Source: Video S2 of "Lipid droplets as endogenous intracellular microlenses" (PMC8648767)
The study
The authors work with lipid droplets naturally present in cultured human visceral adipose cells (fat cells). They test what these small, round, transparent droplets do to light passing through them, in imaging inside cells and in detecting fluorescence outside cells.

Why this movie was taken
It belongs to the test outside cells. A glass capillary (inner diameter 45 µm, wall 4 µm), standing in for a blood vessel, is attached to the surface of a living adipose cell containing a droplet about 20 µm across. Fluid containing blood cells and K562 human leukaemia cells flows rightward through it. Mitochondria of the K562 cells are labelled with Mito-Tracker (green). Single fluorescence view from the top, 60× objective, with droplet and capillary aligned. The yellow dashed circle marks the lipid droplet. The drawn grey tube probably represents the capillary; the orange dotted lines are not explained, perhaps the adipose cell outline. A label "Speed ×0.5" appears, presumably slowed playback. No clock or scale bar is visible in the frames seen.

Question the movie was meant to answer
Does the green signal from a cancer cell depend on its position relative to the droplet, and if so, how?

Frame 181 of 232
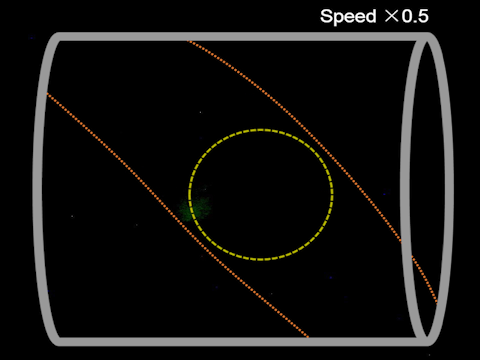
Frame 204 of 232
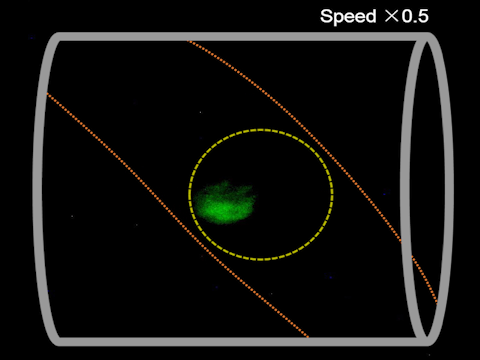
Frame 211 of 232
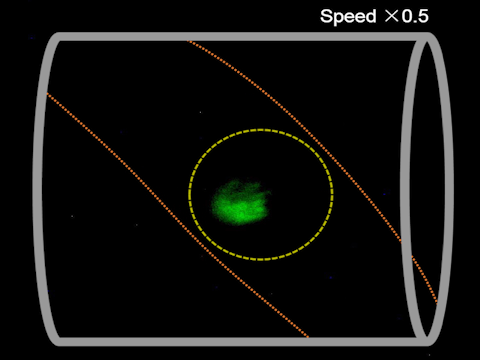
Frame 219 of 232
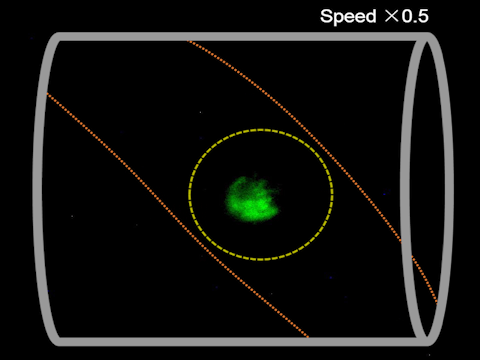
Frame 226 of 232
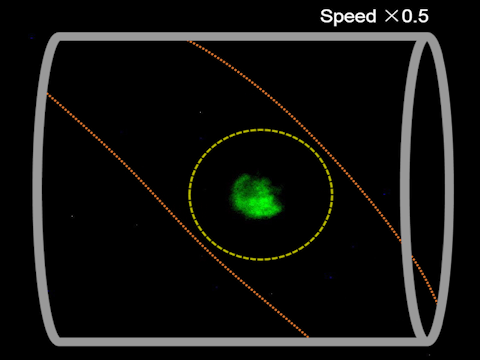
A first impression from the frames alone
Mitochondria become detectable progressively at the droplet rim, so the gain is mostly newly revealed area rather than spot brightness. Seen: from 181 to 204 the leading edge advances steadily while the trailing edge stays close to the rim. The trailing edge then comes away from the rim by 211, and from there the patch stops growing and mainly brightens, levelling off near the centre at 219-226. Earlier notes put the area gain over the upstream baseline at about five-fold and the mean brightness gain at under two-fold. Known: a smooth lipid sphere refracts more strongly than cytoplasm and can concentrate excitation and redirect emission. Inference: a detection boundary set by the droplet outline fits local light gathering better than a cell-wide change in dye or membrane potential, and simple magnification alone would spread the light without adding any. This is the effect the authors were looking for, so the new part is its form: mainly recruitment of sub-threshold mitochondria. There is one cell, no exit and no control, so a focus change during entry remains possible.

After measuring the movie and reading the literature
Cancer cell dims, then brightens, under fat droplet
In one cell, the green patch of a leukaemia cell fades as it nears a fat cell's lipid droplet, then both grows about four-fold in area and brightens several-fold inside the droplet's outline, so newly visible area and brightening go together instead of one replacing the other.

What cannot be tested comes first: this is 1 of 1 cell in one pass, with no exit, no droplet-free pass and no comparable second movie. Whether the droplet causes the change is therefore inferred, not shown.

A leukaemia cell with green mitochondria flows toward a 20 µm lipid droplet in a fat cell. The first reader proposed that from frame 181 to 226 its signal rises mainly because hidden mitochondria become visible at the rim, not because visible ones brighten.

The geometry is real. The movie contains ten distinct exposures, seven in this window. In the first three the trailing edge stays within about 0.6 µm of the drawn rim while the leading edge advances 38 px; the patch then comes away, stops growing by 211 and levels off in brightness.

The interpretation is half right. Most of the final light (58-84%) lies outside the first footprint, and against the upstream baseline area grows more (4.7x) than registered landmarks brighten (2.7x, range 1.3-3.5). But within the window itself the brightest 200 pixels rise six-fold without any registration, and the landmarks rise about 6.4-fold (3.7-7.9 under misregistration), against four-fold for area. Recruitment and brightening happen together. One gain plus one black cut-off reproduces exposures 181-219 with about 4% error, over a wide range of offsets, so they need not be separate processes. The patch also grows across the flow, and new pixels are not behind the old ones, so the rim is not simply a mask.

Several measurements go against this reading. The gain model fails for the upstream patch, its offset is not identified, and a two-fold enlarged copy resembles the final patch at least as well. Magnification, focus change or rotation probably contribute. Signal also falls to about 0.38 of upstream before rising, and this survives exclusion of drawn-line pixels. A dim ring around the focus could do it, but the fade starts well outside the rim, before much movement, so depth or rotation is as good an account.

The paper already states the sequence: weak outside, slightly enhanced at the edge, strong at the centre. Its Fig. 5b,c shows the patch becoming larger and brighter. It attributes the edge to collection and the centre to focused excitation; the movie cannot separate these. No opened figure splits area from brightness or shows the dip; the supplementary images could not be opened.

Verdict: edge behaviour confirmed in one cell; 'area rather than brightness' narrowed to 'area and brightness together'; lens gain plausible and already the paper's claim.

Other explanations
1. Rim-limited reveal, the first reader's form (about 12% as main cause). For: trailing edge within 0.6 µm of the rim for three exposures; most final light lies outside the first footprint. Against: height grows 2.6-fold across the flow, new pixels are not behind shared ones, the brightest 200 pixels rise 6-fold.
2. Magnification by the droplet plus gain (about 35% as a substantial contributor). For: an upstream patch enlarged 2.2-2.3x matches the final patch at 0.92-0.94, better than the gain model there (0.86); the paper reports about 2x magnification for droplets close to the object and Fig. 3 shows it. Against: smooth blobs correlate easily; models tie at 184 (0.917 and 0.911); image steps shorten inside the rim (24, 21, then 12, 7, 12 px), while steady flow under magnification should lengthen them; magnification cannot add light.
3. Focus, depth change or cell rotation (about 35% as contributor). For: upstream patch has a different shape; patch drifts about 10 px upward; in Fig. 3 the image through a droplet depends strongly on focal plane. Against: total light rises 15.7x from the minimum. Not testable: no depth data.
4. Motion blur as cause of the early dip (about 15%). For: fading starts as the cell starts to move. Against: at 170 it has moved 1-2 px but is already at 0.74; width stays 19-21 px despite 21-24 px steps.
5. Display saturation: 2-14 pixels; may help the plateau only.

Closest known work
PMC8648767 (source, opened): nearest. Same cell and effect; left as new are only the quantitative split and the early dip, in one cell. PMC9036029 (opened, passages): polystyrene microspheres concentrate light on neurons and cut the power threshold by about 75%; same idea of local gain lifting targets over a threshold, but synthetic spheres and no passing cell. PMC3958222 (opened, passages): PDMS lens raises fluorescence of dyes and Chlorella in microfluidics; same aim, macroscopic lens. PMC5766610 (opened, passages): useful image limited to the central part of a microsphere; position dependence, no flow. PMC12836352 (not opened, abstract only): lipid droplets as optical resonators in adipocytes; different effect. Searches returned no record of a cell's signal dipping at the rim of a biological lens; that is a limited search.

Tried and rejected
Uniform gain with no black level: rejected for the rim exposure (area above 25 predicted 0, observed 184; shared-offset error 0.23 at offset 0). Gain plus black level for the two earliest upstream exposures: rejected even with free offset. Rim as a mask revealing the cell from behind: rejected as main cause. Pure magnification: rejected because total light rises 8.8x over upstream. Gain against magnification by correlation: inconclusive. Drawn lines covered 18-21% of the patch at 178-184 and were filled from neighbours; redoing it without those pixels kept the dip and the 6-fold rise, but lowered and widened the landmark gain.

